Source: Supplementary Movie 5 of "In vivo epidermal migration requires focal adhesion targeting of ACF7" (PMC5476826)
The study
The authors examine ACF7, a large protein that can bind both F-actin and microtubules, and a tyrosine (Y259) in its actin-binding region. They grow mouse keratinocytes into skin-like cultures, graft these onto nude mice, wound the grafted skin and image it in the living animal.

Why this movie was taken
It is one of a set comparing grafts of different genotypes after wounding. Here the grafted cells are ACF7 knockout mouse keratinocytes that re-express full-length wild-type ACF7 (label in frame: KO + ACF7 WT). A companion movie shows knockout cells expressing the Y259F mutant. All cells carry histone H2B-RFP, which marks nuclei, shown here in greyscale (bright on black). Cell outlines, ACF7 and the cytoskeleton are not labelled. Single panel, multiphoton microscopy, one frame per minute for 30 min; the printed clock runs from 00:00 to 00:30. No scale bar is shown, and the wound edge and the direction of the wound are not marked in the frames.

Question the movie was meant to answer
Do the nuclei of these grafted cells change position over 30 min in wounded skin, and if so how far, how fast and in what directions?

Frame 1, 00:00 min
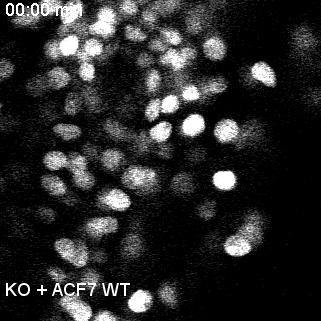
The grafted epidermis is a stratified sheet of keratinocytes that, when wounded, can close the gap by migrating as a group. To move, a keratinocyte extends its front with actin, grips the matrix through integrin adhesions, and must release older adhesions to advance. Work in cultured keratinocytes and mouse skin shows that ACF7 guides microtubules along F-actin toward focal adhesions and promotes their turnover, which favours motility (PMC5458510); without it, adhesions persist and migration slows. Here wild-type ACF7 has been put back into knockout cells, so its tyrosine 259 is intact, and the test is how far these cells travel in living skin compared with Y259F cells. H2B-RFP reports chromatin, so each nucleus stands in for its cell body; protrusions and adhesions go unseen.

At the start, the cells are densely packed on one side and thin out to scattered nuclei on the other. That sparse region could face the wound, but it could also hold unlabelled cells or tissue outside the focal plane. Most nuclei are smooth ovals or rounds with no clear mitotic figures. Their long axes share no field-wide direction, although a few slender nuclei flank a dark space among the packed cells. Sharp nuclei overlap dim, blurred ones, probably cells at different depths, though H2B-RFP level also varies. One frame cannot show whether any cell is migrating.

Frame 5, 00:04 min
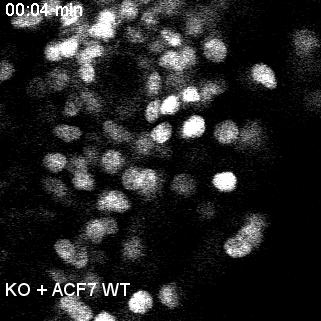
Over these four minutes the keratinocytes hold their places in the sheet: neighbours stay neighbours, and no nucleus advances into the sparse region. Nearly all nuclei, packed and isolated alike, shift together by less than a tenth of a nuclear diameter, slowly in the first two minutes and about twice as fast in the next two. Such a shared shift fits slight movement of the living skin better than crawling, although slow advance of the whole sheet could look similar.

Some nuclei fade while overlapping or adjacent ones sharpen, and several elongated shapes now resolve into two overlapping nuclei. In two pairs at the edge of the sparse region, the inner partner dims and the outer one brightens. This is probably a small change in the depth being imaged, since H2B is stable in chromatin and would not turn over this fast. It supports the earlier reading of stacked cells and should not be taken for division or cell loss.

The stillness says little yet about ACF7: basal keratinocytes near scratch wounds in mouse skin move at a median of about 3 µm per hour (PMC7723264), so four minutes may yield only a fraction of a micron.

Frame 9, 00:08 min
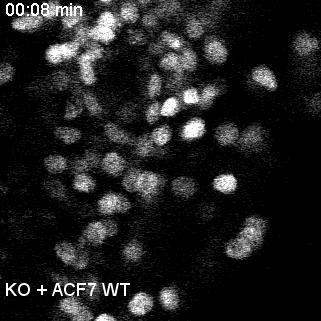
The keratinocytes still keep their neighbours, and no cell crawls past another. What continues is a slow, shared displacement of about a tenth of a nuclear diameter, building gradually over the four minutes and a little larger than in the first four. If these nuclei are 8 to 10 µm across (a guess, with no scale bar), that is about 1 µm. Basal keratinocytes near scratch wounds in mouse skin move at a median of about 0.2 µm in the same time, with a wide spread between cells (PMC7723264), so this would be at the fast end of wound migration, though speed alone cannot rule out collective advance. But isolated cells and packed cells at apparently different depths share nearly the same displacement, and it runs roughly along the boundary of the sparse region, not into it. Cells migrating individually would differ in speed and heading, so slow settling of the living skin remains the better explanation.

Several nuclei dim while others become clearer, and more overlapping pairs separate, consistent with continued depth drift. No nucleus shows condensed mitotic chromatin or fragmentation. Any ACF7-dependent migration is still too small to separate from tissue movement.

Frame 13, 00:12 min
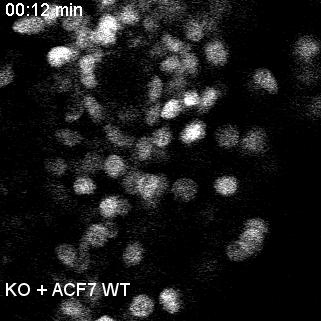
The grafted keratinocytes again move as one. Over these four minutes nearly all nuclei, packed and isolated alike, shift by slightly more than a tenth of a diameter, gradually and mostly along the edge of the sparse region. That brings the total to perhaps a third of a diameter, at a pace clearly above that of the first minutes, and still no cell has changed neighbours or led the others. Small differences in step size are too close to measurement error to count as individual crawling. A shared heading fits creeping tissue as well as slow collective advance.

Slender nuclei lie tangentially around a dark, rounded space, as epithelial cells often do around a follicle, fold or other unlabelled structure, though its identity is a guess. The space travels with its rim cells and keeps nearly the same width, so they are not closing it like a small wound. In scratch-wounded mouse skin, follicles stay put while migrating basal cells flow past them, exchanging neighbours (PMC7723264). If this space is a similarly anchored structure, its travel with the cells favours displacement of the tissue.

Some nuclei dim while others sharpen, which depth drift explains better than bleaching alone.

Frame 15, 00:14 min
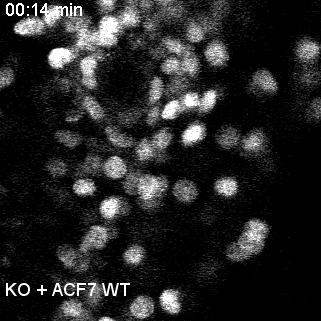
The keratinocytes are still carried along together, with no sign of crawling. Over these two minutes packed and scattered nuclei alike move less than a tenth of a diameter, on the same heading as before and at a similar pace. Neighbours keep their places, and the nuclei lining the rounded space stay the same distance apart across it. This persistence weakens a brief twitch or breathing jolt as the cause, but slow tissue creep and whole-sheet advance remain hard to tell apart without a fixed landmark.

Nearly all nuclei dim together at 13 minutes and are brighter by 14 than at 12. Chromatin-bound H2B-RFP could not be lost and replaced that fast, so this is an imaging effect, and brightness should not be read as a change in the cells. One wedge-shaped nucleus in the sparse region now looks rounder, probably because a slightly different depth is in focus; its position barely departs from the shared shift.

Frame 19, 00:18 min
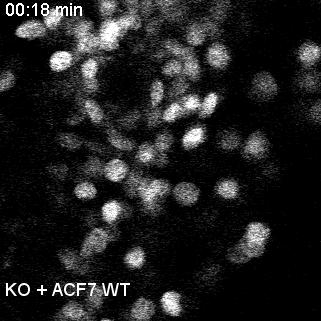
The keratinocytes are still being carried as a block, and no cell is clearly migrating relative to its neighbours. Packed and scattered nuclei alike move slightly more than a tenth of a diameter in small steps, bringing the total since the start to about half a diameter. With nuclei of 8 to 10 µm (still a guess), the pace is a little over 1 µm in four minutes, nearly double that of the first four minutes, and the shared heading has begun to turn slightly toward the sparse region. Packed and scattered cells take this speed-up and turn together, as tissue creeping beneath them would produce, though a coordinated sheet could do the same.

The tissue probably also shifts in depth. In the paired nuclei on the rim of the rounded space and in the isolated doublet, one partner fades while the other stays distinct, and a lone nucleus in the sparse region turns dimmer and rounder. Combined sideways and depth movement favours creep of the living skin, although a sheet advancing over a sloping surface could look similar. The rim cells keep their spacing, so they are not closing the space. Any contribution from ACF7 remains unresolved.

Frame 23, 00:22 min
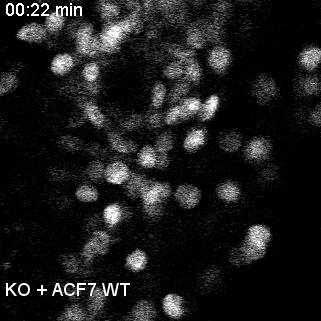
The grafted keratinocytes are still carried as a unit, with no sign that any cell is pulling ahead. Packed and scattered nuclei shift together by slightly more than a tenth of a diameter, bringing the total to about two-thirds of a diameter, perhaps 5 to 7 µm if my size guess holds. Their shared heading has turned further: it began almost parallel to the edge of the sparse region and is now tilted by roughly 25 degrees toward it. That could be a sheet steering as a whole, but a slow turn shared by cells at different depths also fits tissue still creeping. The spacing between cells shows no clear stretch from the packed region to the sparse one. A sheet pulled by leading cells often stretches near its front, so this favours passive creep, although a uniformly advancing sheet, or a front outside the field, remains possible.

Depth drift probably continues: a nucleus on the rim of the rounded space shortens to a rounder profile as its partner fades, while one below the space becomes clearer beside a fading neighbour. Neither change requires a cell to reshape.

Adhesions in cultured cells commonly turn over within tens of minutes, so ACF7-dependent release could be occurring here, but nuclei alone cannot reveal it.

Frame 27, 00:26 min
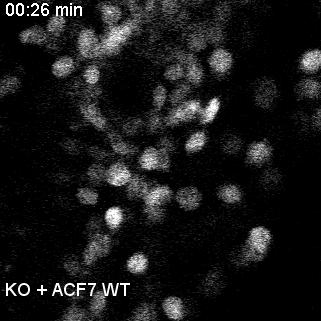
The keratinocytes continue to travel as a coherent block, which is what attached cells would do whether the sheet is advancing or the skin beneath it is creeping. Packed and scattered nuclei alike shift by slightly more than a tenth of a diameter on nearly the heading they had reached by 22 minutes, without a burst or reversal, and the pace no longer rises. The total is now about four-fifths of a diameter, or 6 to 8 µm on my guessed nuclear size. Even after 26 minutes no cell has clearly passed a neighbour, and the rim of the rounded space keeps its width. Desmosomes probably help hold neighbours together: in mouse wounds they persist while adherens and tight junctions loosen (PMC4660216), but they are unlabelled here.

Depth drift probably continues: two rim nuclei blend into one bar, the lower partner of the isolated doublet fades further, and an overlapping pair below the packed cells separates. These changes are not fusion, cell loss or division.

The displacement is large enough to look like fast wound migration, so crediting it to wild-type ACF7 would require a tissue landmark, or a comparison with Y259F grafts in which drift was controlled for.

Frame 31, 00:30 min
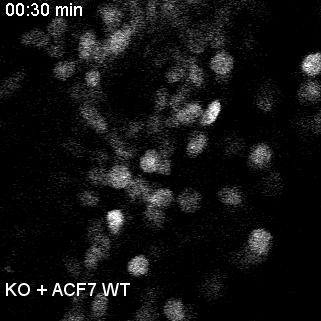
The grafted keratinocytes finish the half hour as one coherent block. Packed and scattered nuclei move slightly more than a tenth of a diameter on almost the same heading, a little below the peak pace, bringing the total to roughly nine-tenths of a diameter. If nuclei are 8 to 10 µm across, that is about 7 to 9 µm, or 14 to 19 µm per hour, with no clear neighbour exchange.

Shared motion alone does not decide the cause. Apparently isolated nuclei may belong to cells joined through unlabelled neighbours, so collective migration also fits. In scratch-wounded mouse skin, basal cells swap neighbours while suprabasal cells stay almost still (PMC7723264), but that was followed over hours, so 30 quiet minutes are only weak evidence for passive transport. The nuclei therefore changed position, but cell migration and tissue displacement remain unseparated, and so does any contribution of ACF7 with Y259 intact.

Rim and packed nuclei fade more than several scattered ones. In two pairs at the edge of the sparse region the once-bright inner partner is now much dimmer than the outer one. The band of nuclei in focus has thus moved toward the sparse region further than the cells themselves did, so newly visible nuclei there need not be arrivals. The brightest nucleus below the packed cells gains a short extension, probably an underlying nucleus coming into focus. Uneven depth change explains this better than bleaching alone; no division or death is evident.

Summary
A stratified epidermis closes a wound when joined keratinocytes crawl, gripping the matrix and releasing older adhesions. In other work, ACF7 promotes that release by guiding microtubules along F-actin to adhesions (PMC5458510). Here H2B-RFP reveals only the nuclei of knockout cells carrying wild-type ACF7.

From 00:00 to 00:30 the keratinocytes behaved as a coherent block. Most trackable nuclei moved about a third of a diameter by 00:12 and nine-tenths by 00:30. The pace roughly doubled from the first four minutes to about 00:14 to 00:22, then levelled off. The shared heading began along the edge of the sparse region and turned by about 25 degrees toward it by 00:22. I saw no clear neighbour exchange, division or death. Slender nuclei around a rounded space, clear by 00:14, travelled with it without closing it.

Meanwhile the imaged depth probably changed: packed nuclei faded while others sharpened in the sparse region. The dimming at 00:13 was an imaging effect. Connected cells advancing together and living skin creeping beneath the microscope both fit this behaviour.

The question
Partly answered. The nuclei do change position: most move about nine-tenths of a diameter between 00:00 and 00:30 on a shared, slowly turning heading. If nuclei are 8 to 10 µm across (a guess), that is 7 to 9 µm, or 14 to 19 µm per hour, well above the median of about 3 µm per hour for basal cells near scratch wounds in mouse skin (PMC7723264). As a group, sparse-side nuclei go no farther than packed ones. A few seem to, but their focus also changes.

In the companion movies the knockout nuclei barely move. Y259F nuclei shift about a quarter of a diameter, nearly all in the first eight minutes, and unmanipulated wild-type nuclei shift more than one diameter, mostly in the first 16 minutes. The order fits a role for ACF7 and Y259, but each is one field, and much of the movement is shared by the whole field and changes pace abruptly in the wild type. The movies do not show whether this is migration or tissue displacement, nor whether it heads toward the wound. A drift-corrected comparison against a tissue landmark is still needed.

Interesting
First, the packed and scattered cells keep their arrangement while speeding up and turning together. This could mean strong junctional coupling in a solid-like sheet, or simply passive transport. I am confident of the coherence, not its cause. Imaging collagen by second harmonic as a landmark, with a membrane label, would separate these.

Second, slender nuclei lie tangentially around the rounded space from about 00:08 onward. Cells may be wrapping a follicle-like structure, fold or cyst in the graft. Follicles stay put as migrating cells pass them in scratch-wounded skin (PMC7723264), so if this one is anchored, its travel with the cells favours tissue displacement. The arrangement is fairly clear, its identity a guess. Depth stacks and staining for keratins and basement membrane would test this.

Third, in pairs at the edge of the sparse region the inner nucleus fades while the outer one sharpens, crossing over between about 00:08 and 00:12. The sparse region therefore already held cells at another depth, and their appearance is not arrival. A sloping or tilting sheet passing through the imaging plane could do this; cells moving between layers are a less likely alternative. I am fairly sure depth is involved. Repeated three-dimensional stacks, tracking nuclei relative to the basement membrane, would distinguish them.

